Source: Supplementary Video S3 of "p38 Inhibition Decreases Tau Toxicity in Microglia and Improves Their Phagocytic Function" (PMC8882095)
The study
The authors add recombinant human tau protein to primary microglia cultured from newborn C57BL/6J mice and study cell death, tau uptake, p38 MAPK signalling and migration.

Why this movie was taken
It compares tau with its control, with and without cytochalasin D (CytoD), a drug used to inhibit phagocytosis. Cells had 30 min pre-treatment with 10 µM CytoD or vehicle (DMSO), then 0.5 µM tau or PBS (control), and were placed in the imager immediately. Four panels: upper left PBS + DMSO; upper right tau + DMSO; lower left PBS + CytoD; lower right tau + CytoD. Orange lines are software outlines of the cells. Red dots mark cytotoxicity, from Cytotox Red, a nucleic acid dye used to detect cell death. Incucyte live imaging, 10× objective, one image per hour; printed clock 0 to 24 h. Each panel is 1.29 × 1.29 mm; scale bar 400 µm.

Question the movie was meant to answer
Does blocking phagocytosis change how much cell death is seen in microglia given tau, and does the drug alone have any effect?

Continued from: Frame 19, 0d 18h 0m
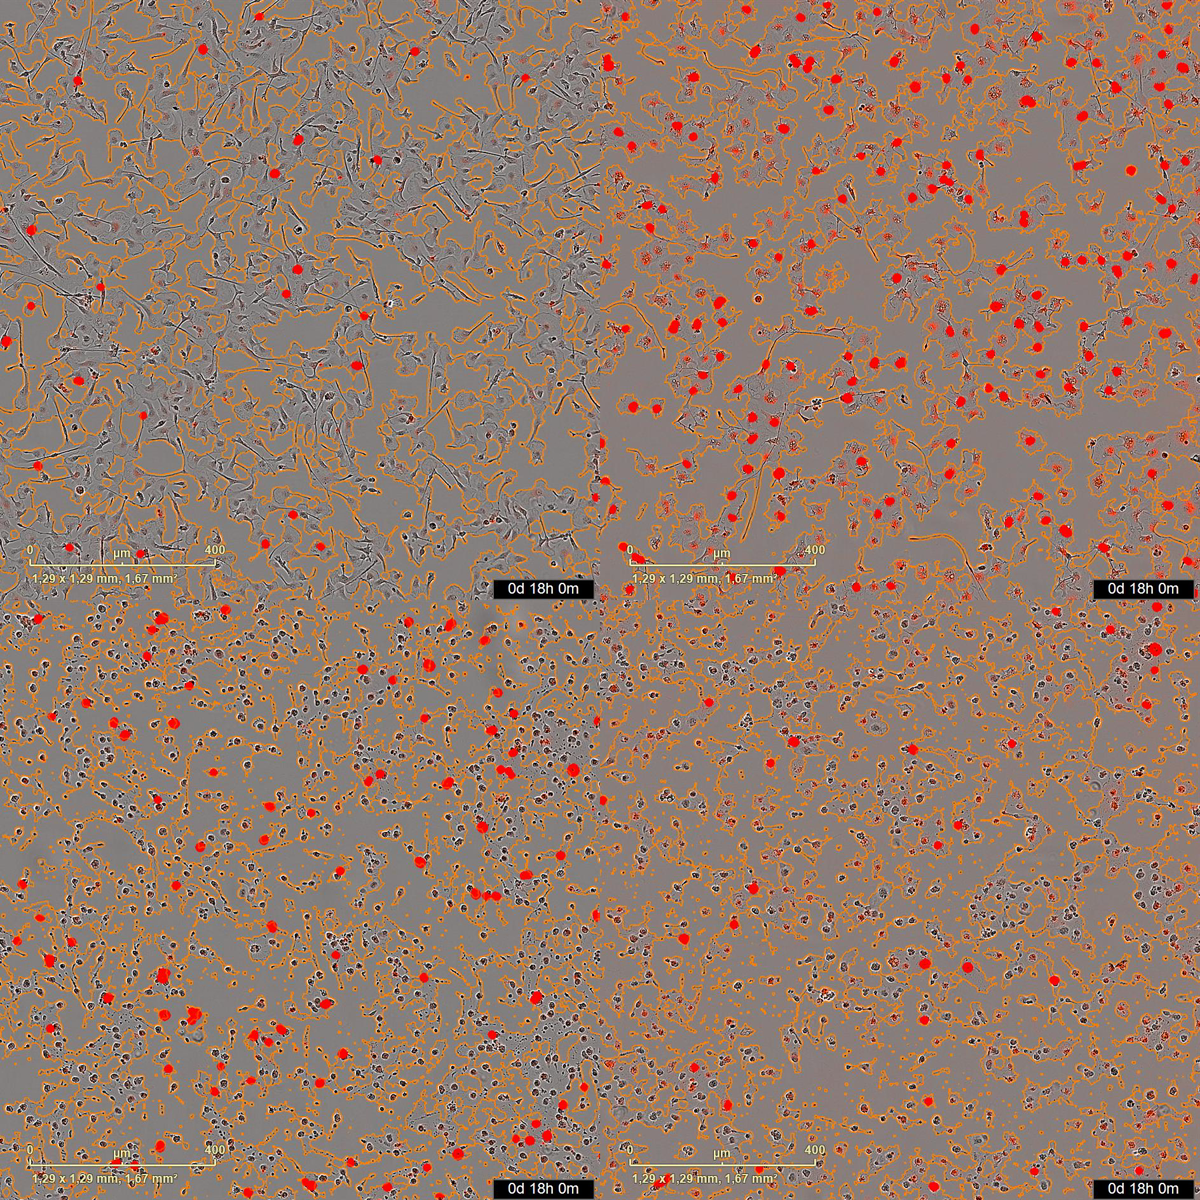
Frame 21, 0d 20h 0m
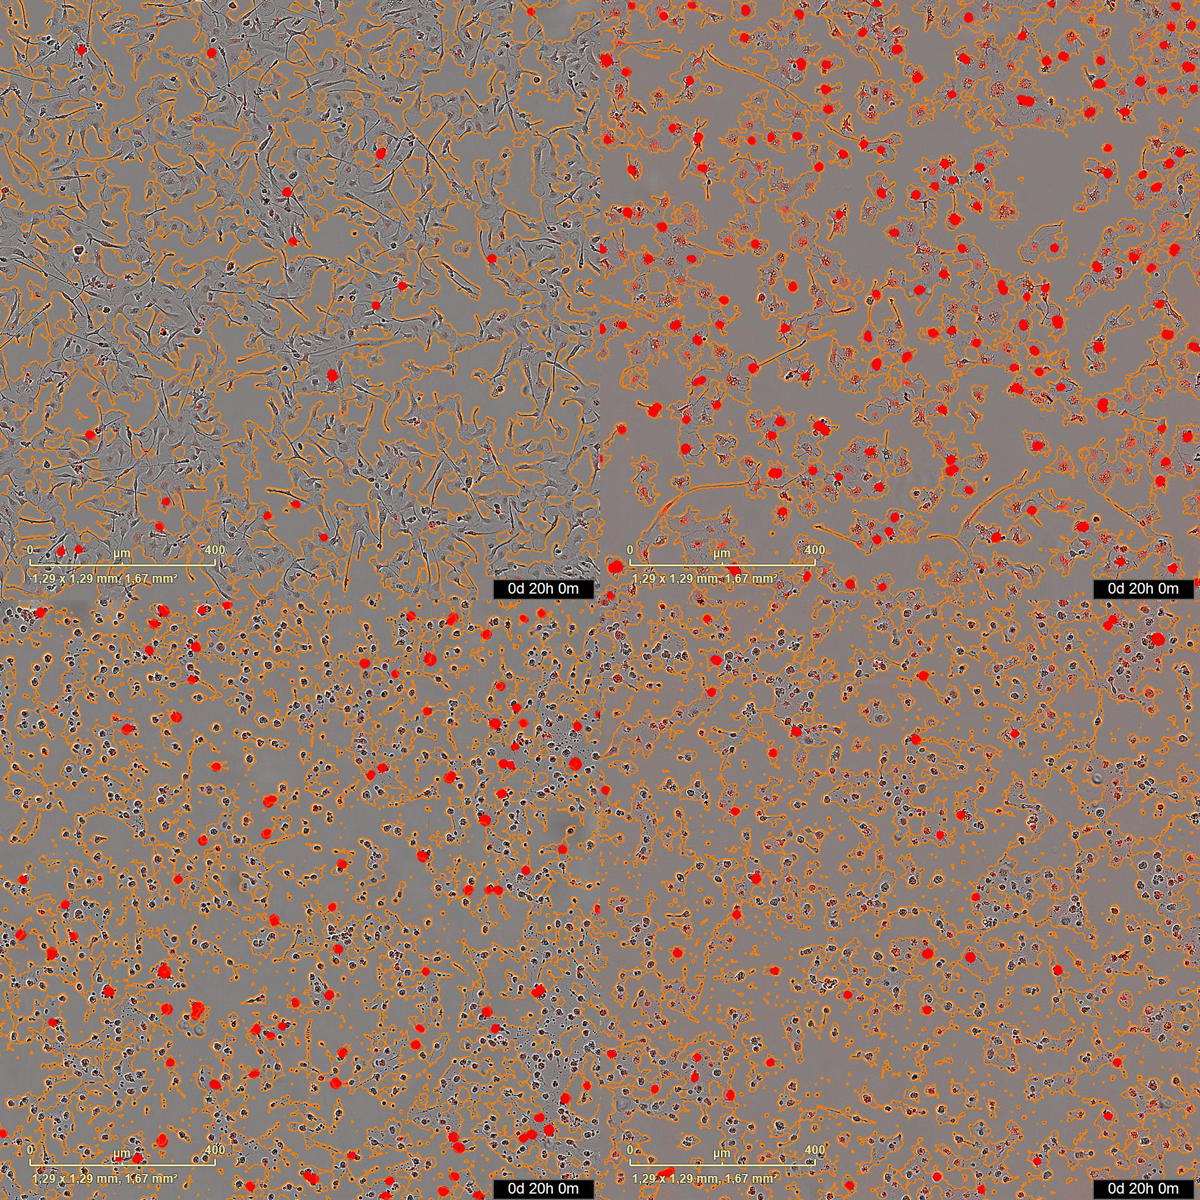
The rise in permeable tau + DMSO microglia has slowed sharply. Sharp Cytotox Red spots go only from just over one hundred and forty to about one hundred and fifty in two hours, so cells newly leaking are now nearly matched by spots being lost. Individual positions still turn over as surviving cells remodel, so new permeability is probably offset by detachment, movement out of view or fading and merging of spots. One merged spot overlies a dark, compact clump, which fits dead cells, but most cells remain flattened, with grainy internal signal and changing long processes.

Tau + CytoD rises from about thirty to the high thirties, with new spots scattered among persistent ones on the immobile cells. PBS + CytoD rises by about as many, from the mid-eighties to just over ninety, so this increase need not be slower tau damage; it may be what CytoD-treated cells do without tau. PBS + DMSO stays near twenty. The fourfold gap between tau wells remains, without isolating phagocytosis as its cause.

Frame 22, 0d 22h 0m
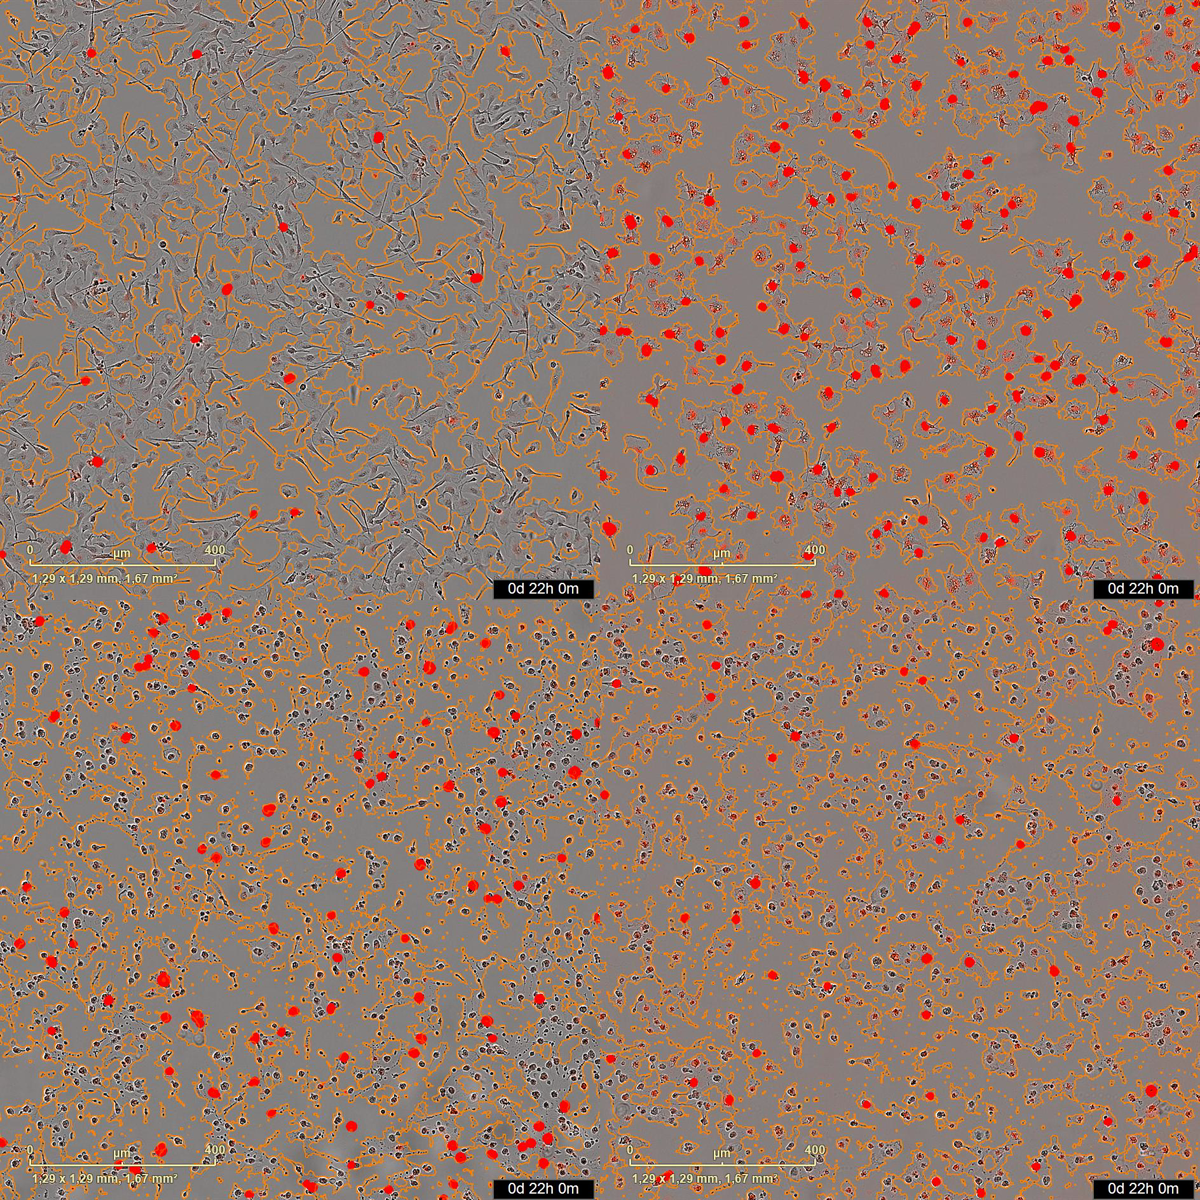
The tau + DMSO microglia are now at a plateau. Sharp Cytotox Red spots remain near one hundred and fifty, so newly permeable cells are roughly balanced by spots being lost, or few cells are newly affected. The most susceptible cells may already have leaked, or most of the tau may have been taken up; neither can be measured here. Many cells remain broad, ruffled and attached, with grainy dye signal around clear vesicle-like bodies and no sharp spot, so carrying this material does not rapidly make every cell leaky. The longest processes seen at 20 h are no longer evident, through remodelling or the shifting view.

Tau + CytoD stays in the high thirties to forty, about a quarter of tau alone: most spots persist on the same rounded cells, while several gains and losses nearly cancel. PBS + DMSO stays just under twenty. PBS + CytoD also levels off, just above ninety, with gains and losses balanced. Actin disruption therefore still limits the tau-associated response without a late catch-up, although more cells are marked under the drug without tau than with it.

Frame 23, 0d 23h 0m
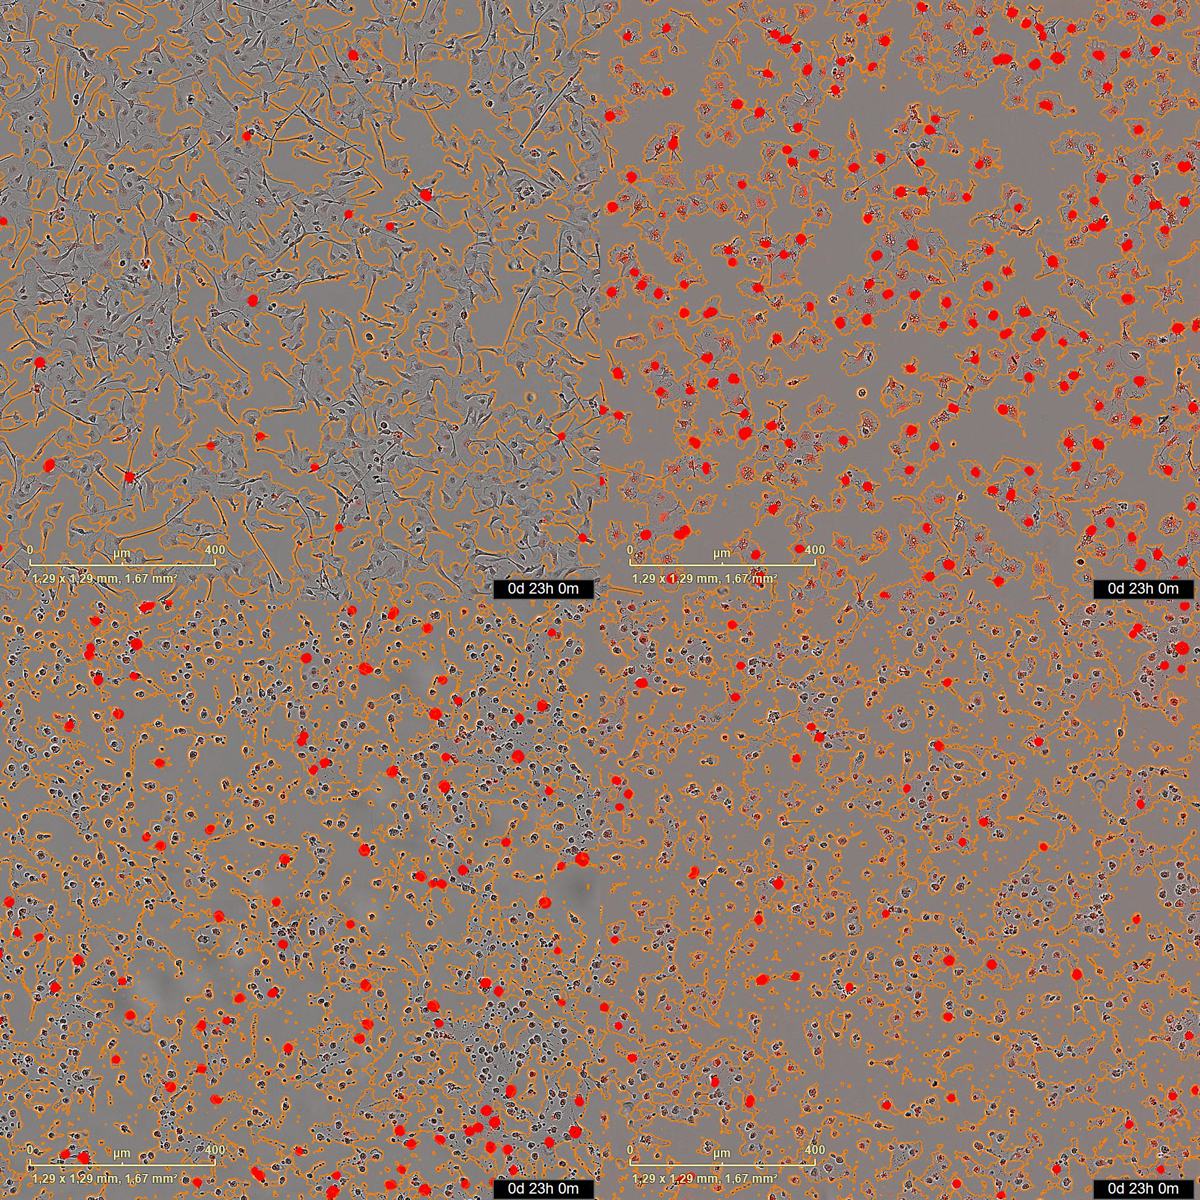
The tau + DMSO microglia remain near their plateau. Sharp Cytotox Red spots go from about one hundred and fifty to one hundred and sixty, a difference within the scatter caused by the moving field and merged spots. Many unspotted cells are still flat and ruffled, with grainy dye signal around clear vesicles, so several hours after the rise slowed, a sizeable group still tolerates this load. A few small, rounded, refractile bodies now lie in the gaps without spread margins. They could be detaching cells, one possible source of turnover, though they lack sharp spots.

Tau + CytoD rises from about forty to about fifty. Some of the added spots lie in a strip of well newly brought into view, but the part of the culture seen at both times also gains about seven, so a modest true increase is likely. Most others persist on the same frozen cells. PBS + DMSO stays just under twenty and PBS + CytoD near ninety-five, with no net change in its shared area. Actin disruption still holds the count with tau to roughly a third of tau alone.

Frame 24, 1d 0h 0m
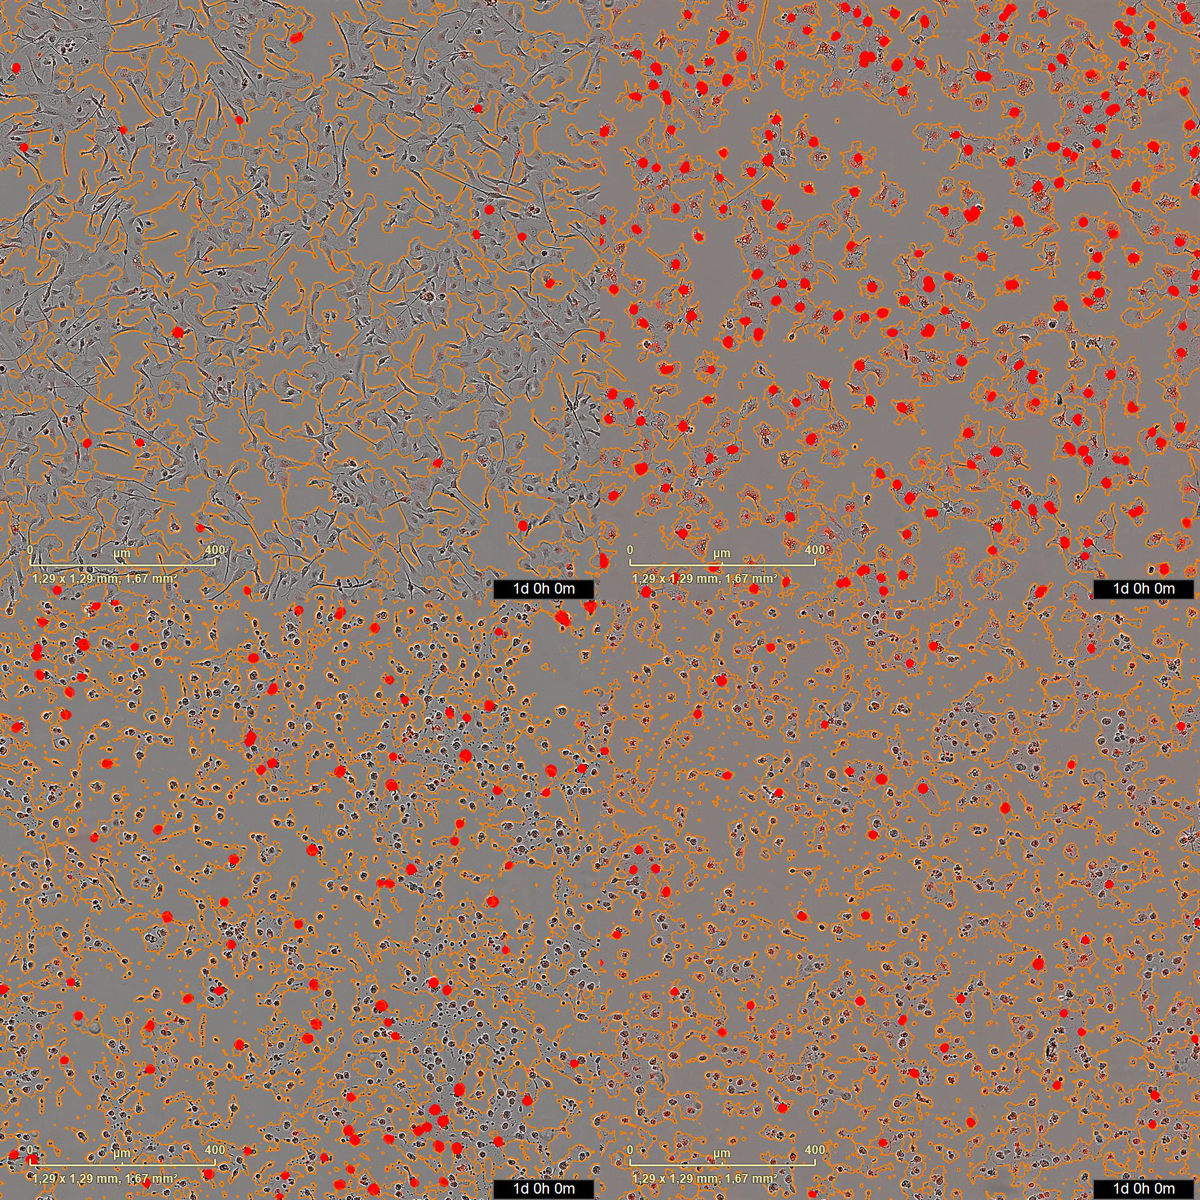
Tau + DMSO microglia end the day still losing membrane integrity. Sharp Cytotox Red spots reach roughly two hundred and five, up from about one hundred and sixty. The view has shifted into a crowded patch, which supplies part of this, but the area seen at both times also rises, from about one hundred and thirty to one hundred and fifty, so death appears to have resumed. More of the spotted cells are now compact, with short spiky margins, and stand alone in gaps. This suggests that they retract after becoming permeable, strengthening the case for real death over internal dye alone. Many unspotted neighbours stay flat, ruffled and grainy.

Tau + CytoD is in the mid-forties after a large shift of view, so no further increase is evident there. PBS + DMSO stays just under twenty and PBS + CytoD near ninety-five, on mostly the same rounded cells.

Over 24 h, tau is therefore associated with progressive death that CytoD greatly limits. The drug alone is not neutral: its spots have roughly doubled from just over forty, through added death, retained dead cells or both. The pattern fits phagocytosis carrying tau toxicity, but CytoD also blocks spreading and motility, tau is unlabelled, and the wells began with unequal baselines.

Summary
Cultured microglia use actin to spread, crawl and engulf material, while intact membranes exclude Cytotox Red. CytoD had already rounded the cells at 0 h; they stayed nearly immobile, and their thin extensions later broke into fragments. PBS + DMSO microglia remained spread and long, and their spots fell from about sixty to just under twenty by 24 h.

With tau alone, the early extracellular haze, probably dye-bound material, largely faded. The microglia broadened, and grainy signal strengthened inside them by 6 h. Sharp spots rose after 7 h: about twenty-five at 9 h, eighty-five at 14 h and one hundred and fifty at 20 h, then nearly levelled before about two hundred and five at 24 h, partly because the view moved into a crowded patch. Late spots increasingly marked compact cells separated by gaps, which supports death of scattered cells after a delay.

Tau + CytoD rose from a few spots to nearly twenty at 9 h, then the mid-thirties at 14 h and mid-forties at 24 h. PBS + CytoD held near forty-five to fifty until 8 h, then climbed to the mid-sixties at 14 h and just over ninety by 20–24 h.

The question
Partly answered. CytoD strongly reduces tau-associated death: the two tau wells are fairly close at 9 h but differ more than twofold at 14 h and about fourfold at 20 and 24 h. In the study's companion movie with Cy5-labelled tau, tau-positive cells are several-fold fewer under CytoD, so reduced uptake is a plausible reason.

The drug alone is not neutral: spots double in PBS + CytoD, and its net gain of about fifty matches the gain in tau + CytoD. Thus tau adds no visible net death under the drug, but added drug toxicity cannot be separated from failure to clear cells that die anyway. Tau wells also start with fewer sharp spots than PBS wells, here and in two companion movies. Tau may therefore hide or sequester dye at first, delaying detection. CytoD also blocks spreading and motility, tau is unlabelled here, and each condition has one shifting field, so a specific role for phagocytosis is unproven.

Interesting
Dead-cell spots disappear from PBS + DMSO but largely persist and accumulate under CytoD (0 to 24 h). Microglia may clear their dead neighbours by an actin-dependent route; detachment, changing fields or drug toxicity could contribute. Confidence is moderate for the pattern, low for the cause. Adding pre-labelled dead cells and tracking engulfment would test it.

Grainy signal strengthens in tau-treated microglia before sharp spots become common (3 to 9 h), but it is not specific to tau. PBS cells carry it more faintly here, even under CytoD, and in a companion movie PBS- and LPS-treated cells have at least as much by about 6 h without later mass death. It may be dye or debris in endosomes and lysosomes. Labelled tau with lysosomal and galectin-3 damage reporters, followed cell by cell, would show whether it precedes damage.

Many tau-treated microglia stay flat and grainy while neighbours become permeable (14 to 24 h). They may differ in load, activation or repair, or simply die later. The heterogeneity is clear; its cause is unknown. Sorting by tau load, then measuring survival and gene expression, would separate these.

